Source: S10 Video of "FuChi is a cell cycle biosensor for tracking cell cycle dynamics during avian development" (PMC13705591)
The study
The authors made a transgenic chicken line, FuChi, carrying the cell cycle reporter H1.0-Fucci(CA)2, and test how well it reports cell cycle phase in cultured cells, fixed tissue and live embryos.

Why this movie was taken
It is part of the whole-embryo light sheet imaging of early development after egg laying. It shows a small epiblast region (about 330 x 330 µm) of extraembryonic tissue, a cut-out that follows tissue movement. By reporter design, nuclear mVenus-hGMNN marks S, G2 and M; mCherry-hCDT1 marks G2, M and G1; both together mark late S/G2/M. Coloured circles are automatic detections of mVenus-hGMNN (green) or mCherry-hCDT1 (magenta) nuclei. White circles also appear; the caption does not explain them. Blue squares outline manually tracked cells. The channel shown in the grey image is not stated. Single panel; printed clock 0 to 740 min, 10 min between frames. Scale bar 50 µm.

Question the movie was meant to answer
How do the two reporter signals change over time in individual cells and across the extraembryonic region, and how long is the cell cycle there?

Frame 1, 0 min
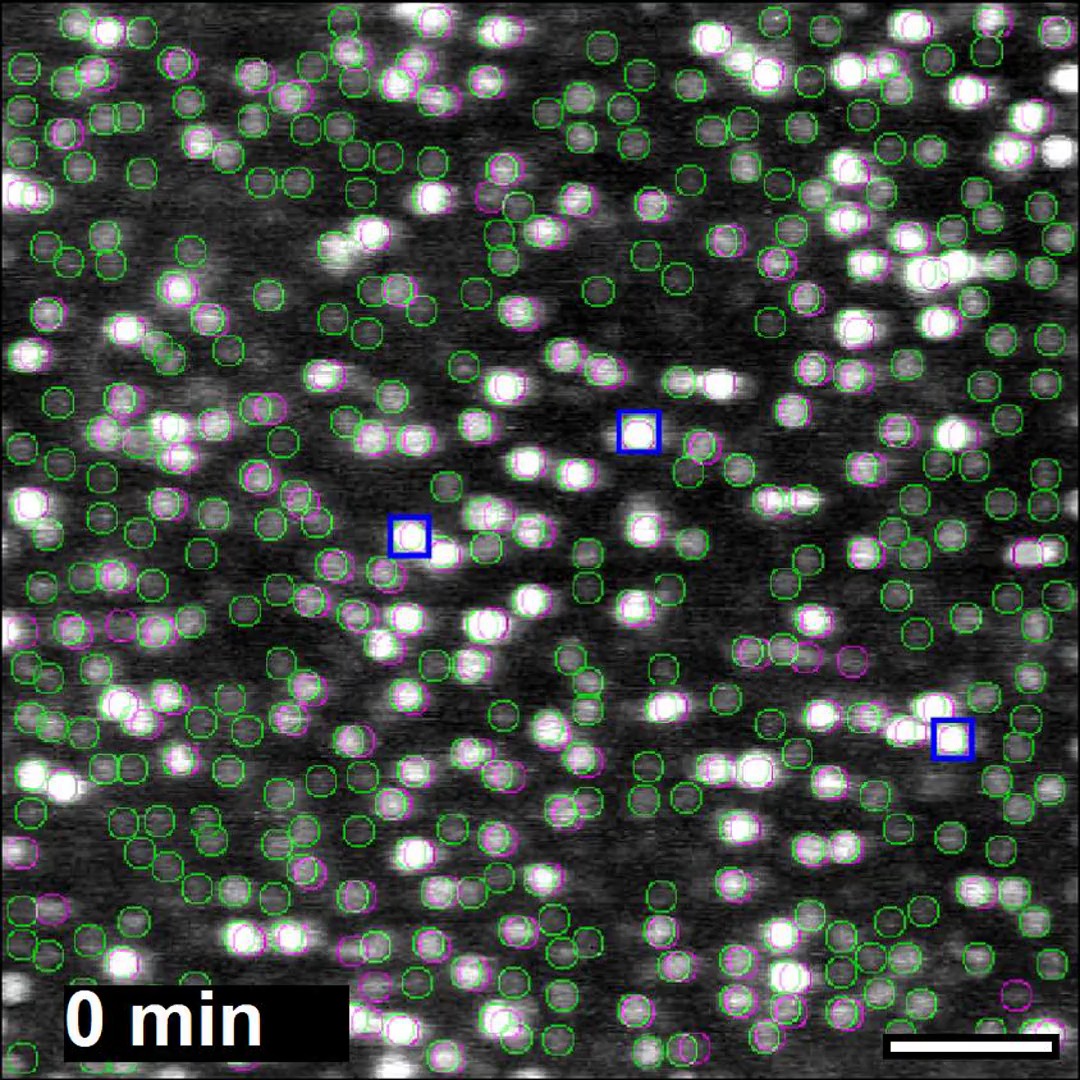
This is the extraembryonic epiblast of an early chick embryo, an epithelial sheet that in other work is known to spread over the yolk while its cells keep dividing. Each nucleus carries two reporters that ubiquitin ligases destroy at opposite times. The APC/C removes mVenus-hGMNN from late mitosis through G1, so it builds up through S and G2. CUL4-Ddb1 removes mCherry-hCDT1 during S phase, so it returns late in S and persists through mitosis into G1. A cycling cell should therefore pass from mCherry alone, to mVenus alone, to both, then divide and lose mVenus. Following single cells from one division to the next would give the cycle length.

The sheet starts out in the later part of the cycle. A couple of hundred nuclei detected with mVenus alone, placing them in S phase, lie among many carrying both reporters, in late S, G2 or M. Only about ten nuclei carry mCherry alone. Either G1 is short, or these cells share a stretch of the cycle that leaves G1 nearly empty; weak G1 nuclei could also escape detection. Double-positive nuclei are generally the brightest and mVenus-only nuclei are dim, as expected if the grey image includes mCherry-hCDT1 or adds both reporters. The three tracked cells are among the bright nuclei, so they are probably close to dividing.

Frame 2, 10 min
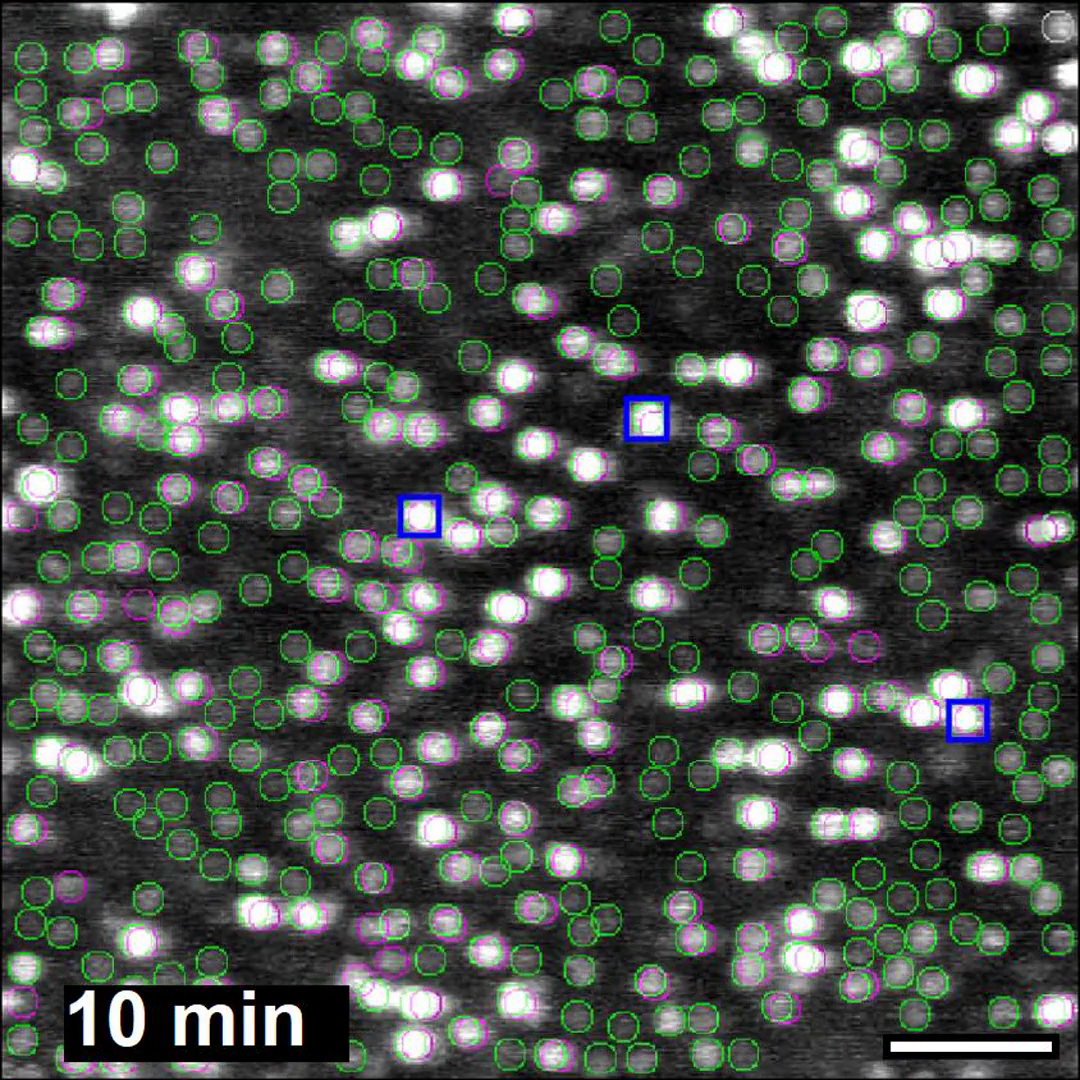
The sheet keeps the same mix of S-phase and late S/G2/M nuclei, as expected if ten minutes is only a small part of each cell's cycle. I see no clear division, and all three tracked nuclei stay bright and compact, consistent with late S/G2. Most nuclei shift together by roughly 5 to 8 µm and largely keep their neighbours, so the epithelium is probably being carried along as a connected sheet. This is motion left over after the cut-out's tracking, so it does not measure the full tissue speed.

Near the centre, an S-phase nucleus newly gains an mCherry-hCDT1 detection, consistent with late S, although one frame could reflect the detection threshold. Several scarce mCherry-only nuclei persist, which makes those detections more credible as G1 cells.

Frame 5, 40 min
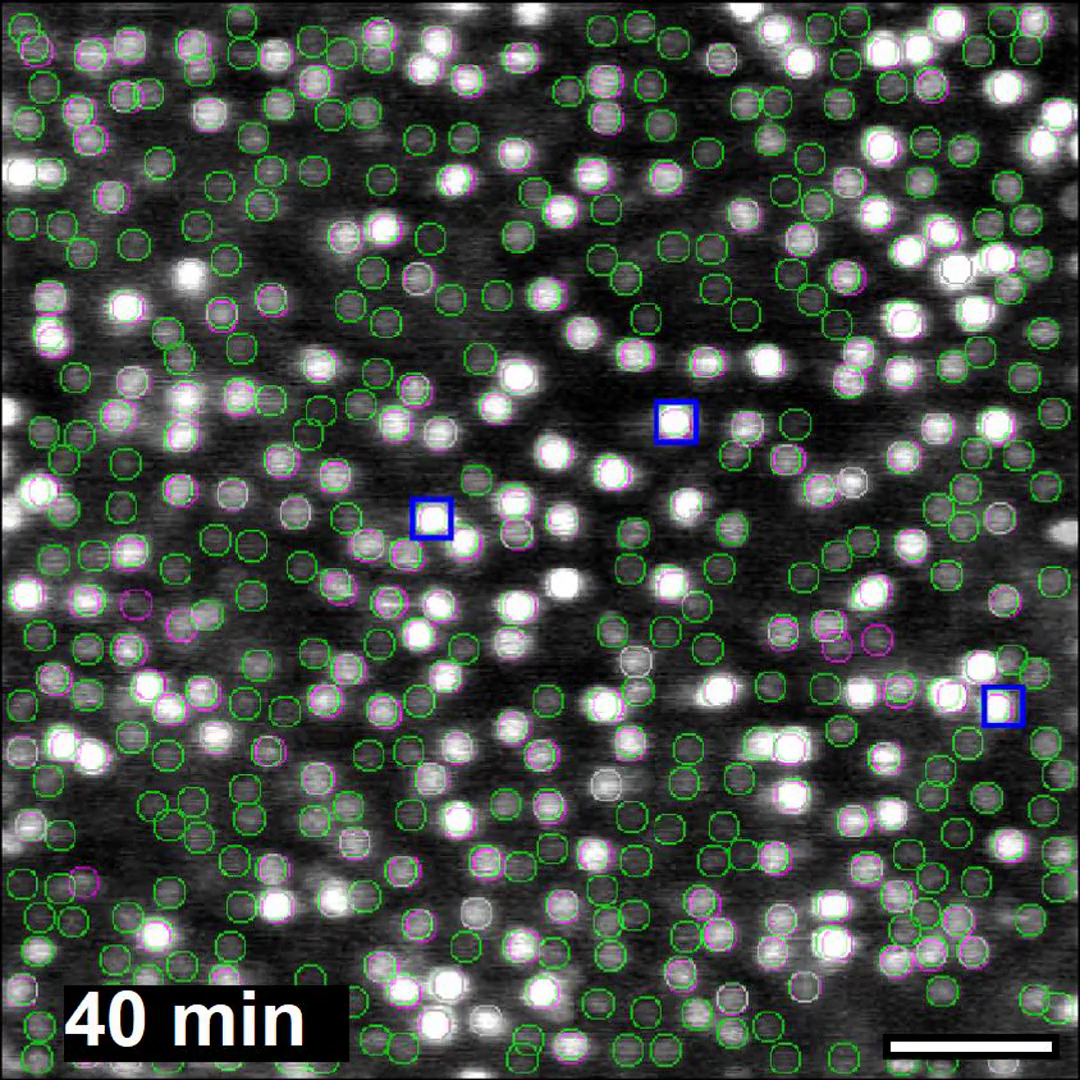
The sheet deforms while its cells stay mostly in the same cycle phases. Nuclei separate along one axis and draw together across it, each by roughly 4 to 8% in 30 min between the tracked cells, while most recognisable neighbours stay together. The earlier drift is therefore not purely rigid. Cell stretching or gradual rearrangement under tissue tension could cause this, but without visible membranes I cannot tell which.

All three tracked nuclei remain bright and compact, consistent with late S/G2, and none divides. The adjacent mCherry-only pair persists throughout, so if these are G1 cells, G1 lasts at least 40 min there; they could be sisters, but their division was not seen.

White outlines increase as the two detections align better, so they probably mark overlapping detections in double-positive nuclei, not a new cycle state.

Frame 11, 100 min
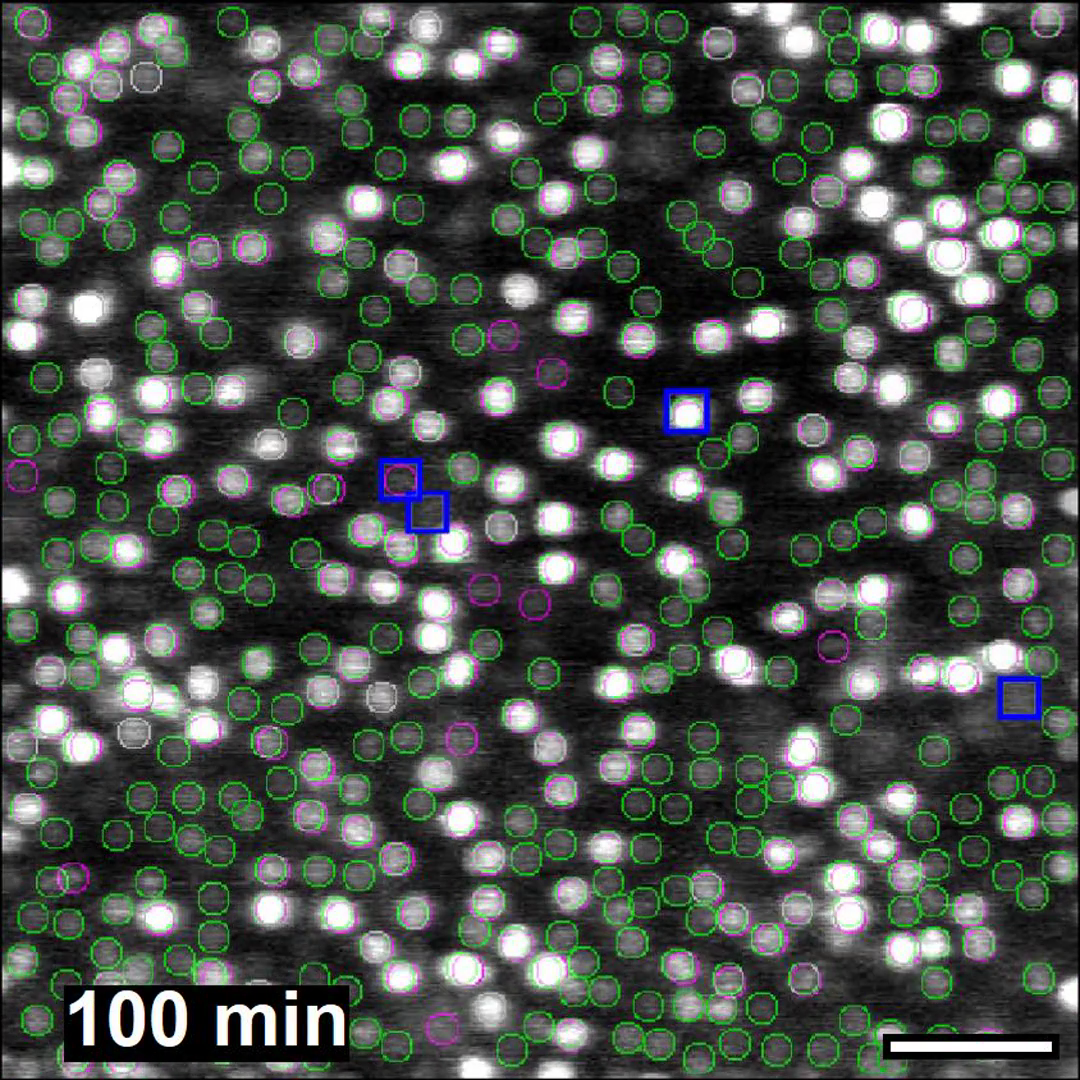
Cells are now dividing, and the newborn cells enter G1 by losing mVenus-hGMNN while keeping mCherry-hCDT1. The tracked cell nearest the centre-left stays bright through 70 min, fades at 80 min while still carrying both detections, keeps mCherry alone at 90 min, and is marked as two dim daughters about 13 µm apart at 100 min; one has an mCherry-only detection. At least two untracked bright nuclei nearby likewise fade and give way to mCherry-only pairs, so the single tracked case is not an artefact. The order fits reporters dispersing at nuclear envelope breakdown, followed by APC/C destroying mVenus-hGMNN from late mitosis. Bright nucleus to separated daughters takes roughly 20 to 30 min.

The rightmost tracked nucleus fades only at 100 min, probably entering mitosis; the uppermost remains bright, so late S/G2 can exceed 100 min.

In the older mCherry-only pair, one cell still has mCherry alone after 100 min. An mVenus detection now overlaps the other, which could be S-phase entry or a close neighbour.

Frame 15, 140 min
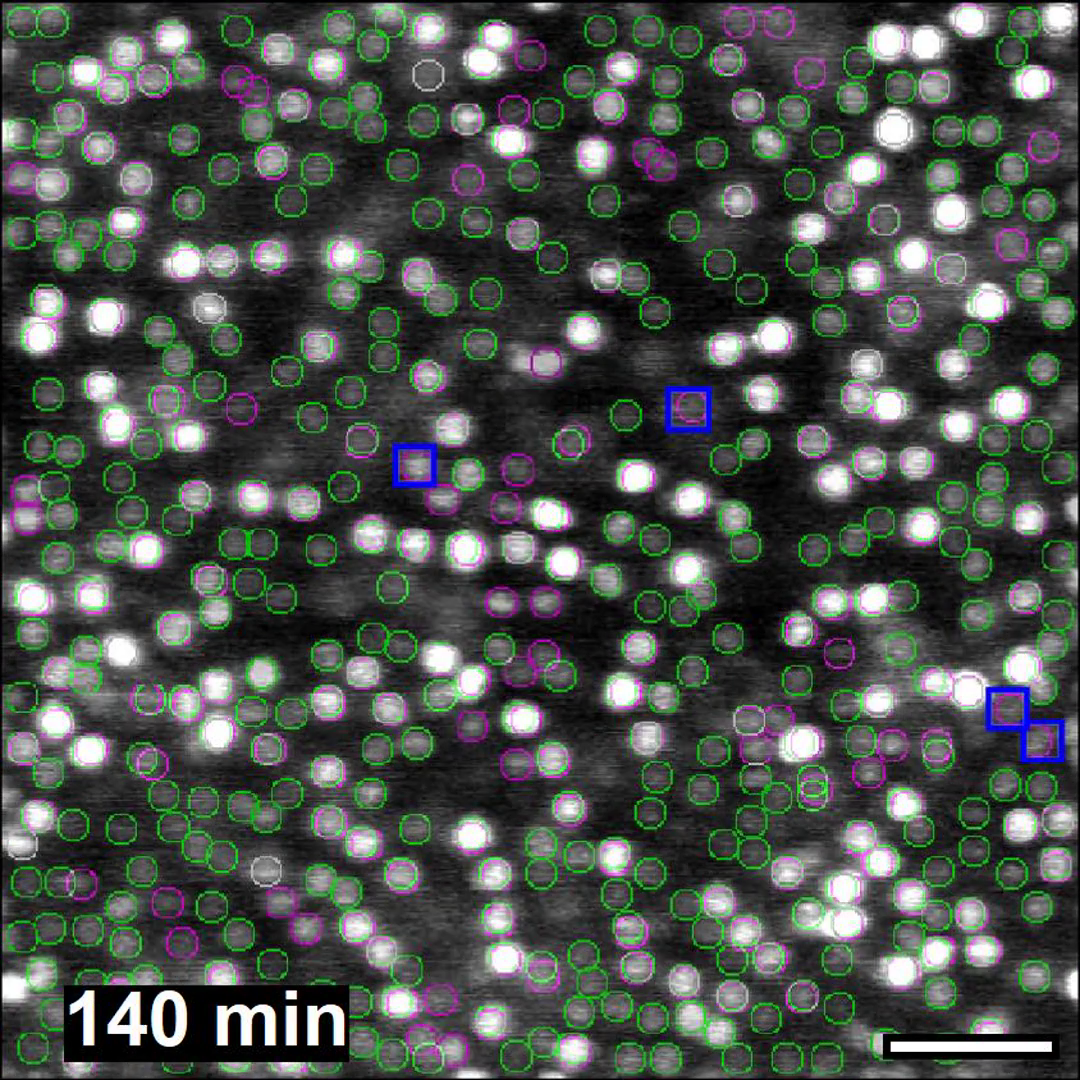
More cells enter G1, and the newborn nuclei refill with reporter. mCherry-only detections rise from roughly a dozen to several dozen, many in pairs like the sisters already followed. The rightmost tracked cell, dim at 100 min, is marked as two daughters by 120 min. The uppermost stays bright to 110 min, starts to dim at 120 min, fades with both detections by 130 min and is mCherry-only at 140 min, probably in mitosis, as no separate daughters are marked.

The centre-left daughters brighten from 100 to 140 min while remaining mCherry-only, as do untracked pairs nearby. mVenus-hGMNN should not rise in G1 while APC/C is active, so the grey image must include mCherry-hCDT1. The fade at division would then mainly reflect dispersal at nuclear envelope breakdown, and the recovery re-import and fresh accumulation while CUL4-Ddb1 is inactive.

G1 outlasts 40 min in these daughters; only one is still boxed. The G1 rise suggests clustered divisions, though improving detection could contribute.

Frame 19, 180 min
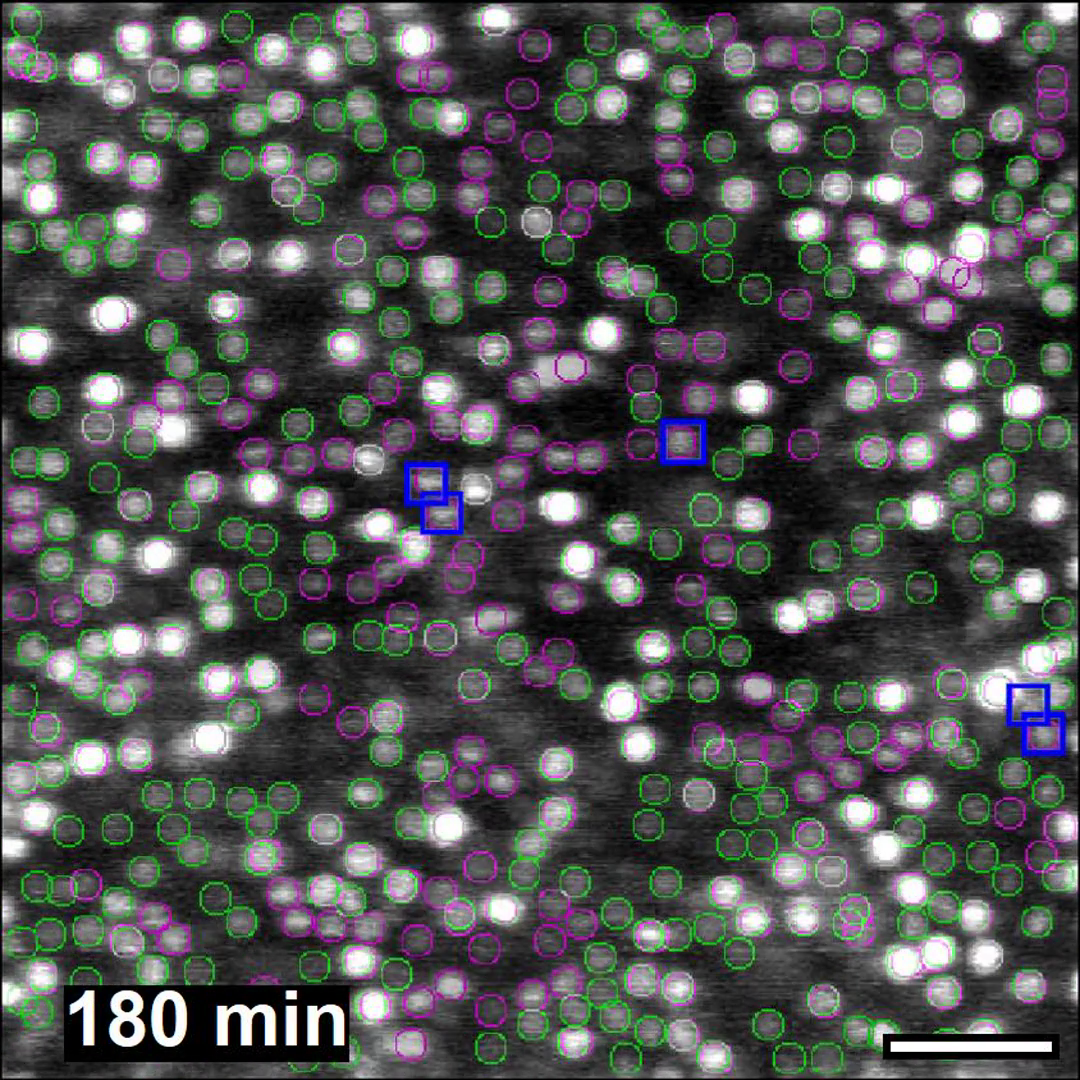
A large group of cells finishes mitosis and moves into G1. mCherry-only detections roughly triple in 40 min and are now scattered across the sheet, often as pairs. mVenus-only S-phase nuclei decline only modestly, from about 270 to 220, and very bright late S/G2/M nuclei are about as common as before. Cells leaving S therefore seem to replace much of what mitosis removes, so synchrony is partial. The pairing favours real divisions over improved detection alone.

The uppermost tracked cell has divided: two daughters lie about 14 µm apart by 150 min, and their nuclei brighten by 170 min, repeating the earlier recovery. Near the centre, an untracked bright nucleus fades by 150 min yet keeps both detections until 160 min, then yields an mCherry-only pair by 170 min. This order supports dispersal at envelope breakdown first, with mVenus-hGMNN destruction by APC/C later.

The centre-left daughters are now brighter, and at least one appears still mCherry-only, suggesting G1 lasts about 80 min or more. Since mVenus-only nuclei show dim grey signal too, that image probably adds both reporters, with mCherry-hCDT1 the stronger.

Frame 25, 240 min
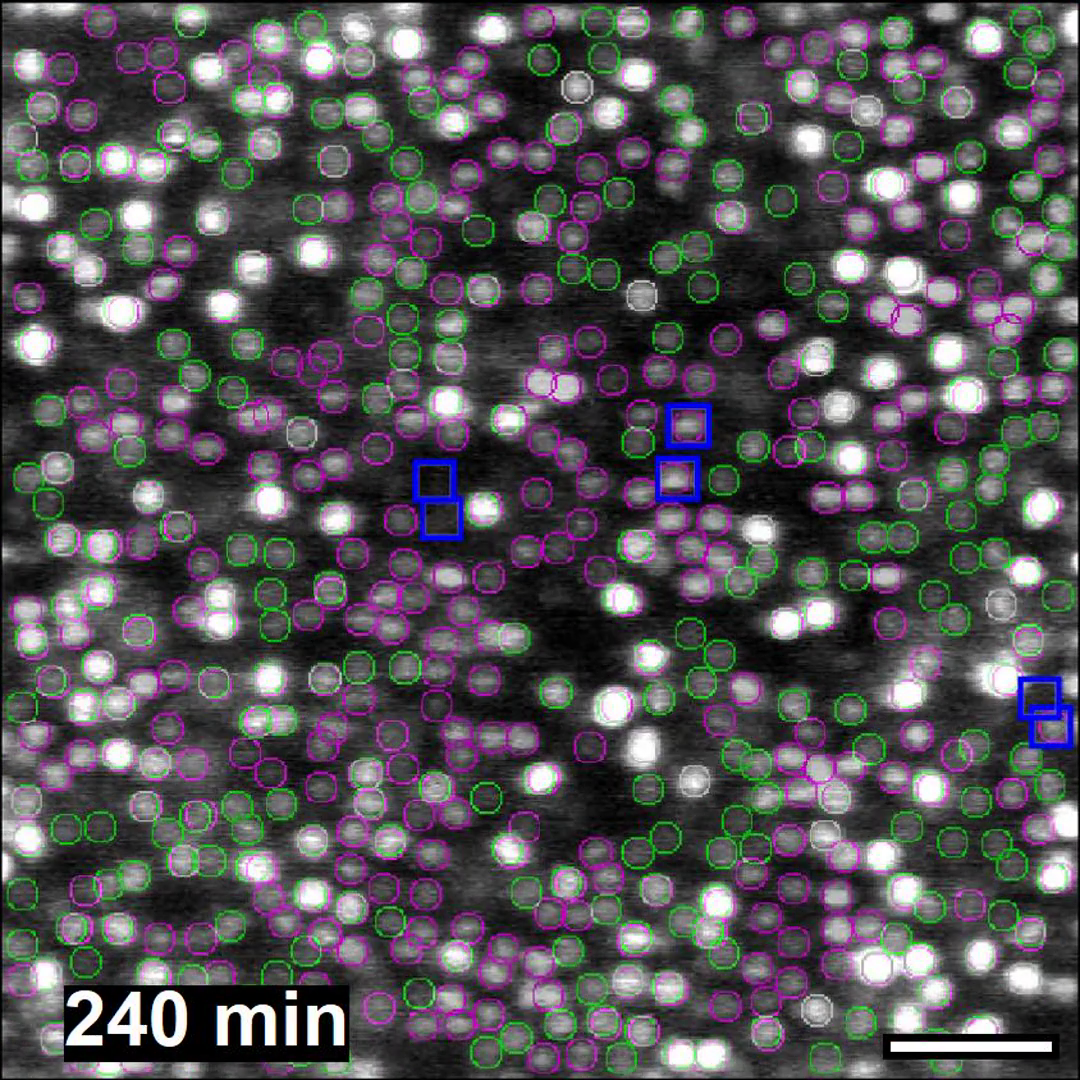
The first daughters we followed now appear to leave G1 and enter S phase. The centre-left sisters stay bright and mCherry-positive through 220 min, dim sharply by 230 min, and at 240 min have no visible nuclear signal or detection. Destruction of mCherry-hCDT1 by CUL4-Ddb1 at S-phase onset would produce this fast loss after a long plateau. Neighbouring nuclei stay sharp and both sisters fade together, which argues against defocus. The missing mVenus detection probably reflects early S, before hGMNN has built up enough to detect.

Marked as daughters at 100 min, this pair spent about two hours in G1. The near absence of G1 cells at the start therefore reflects where cells stood in the cycle, not a short G1. The loss also shows that mCherry dominates the grey signal in G1.

Sisters need not stay synchronous: one rightmost daughter looks dark while the other remains mCherry-only. The uppermost pair stays bright in G1. Across the sheet, mCherry-only nuclei roughly double again since 180 min while mVenus-only nuclei fall by about a third, as cells gather in G1 and the starting S-phase cohort moves on.

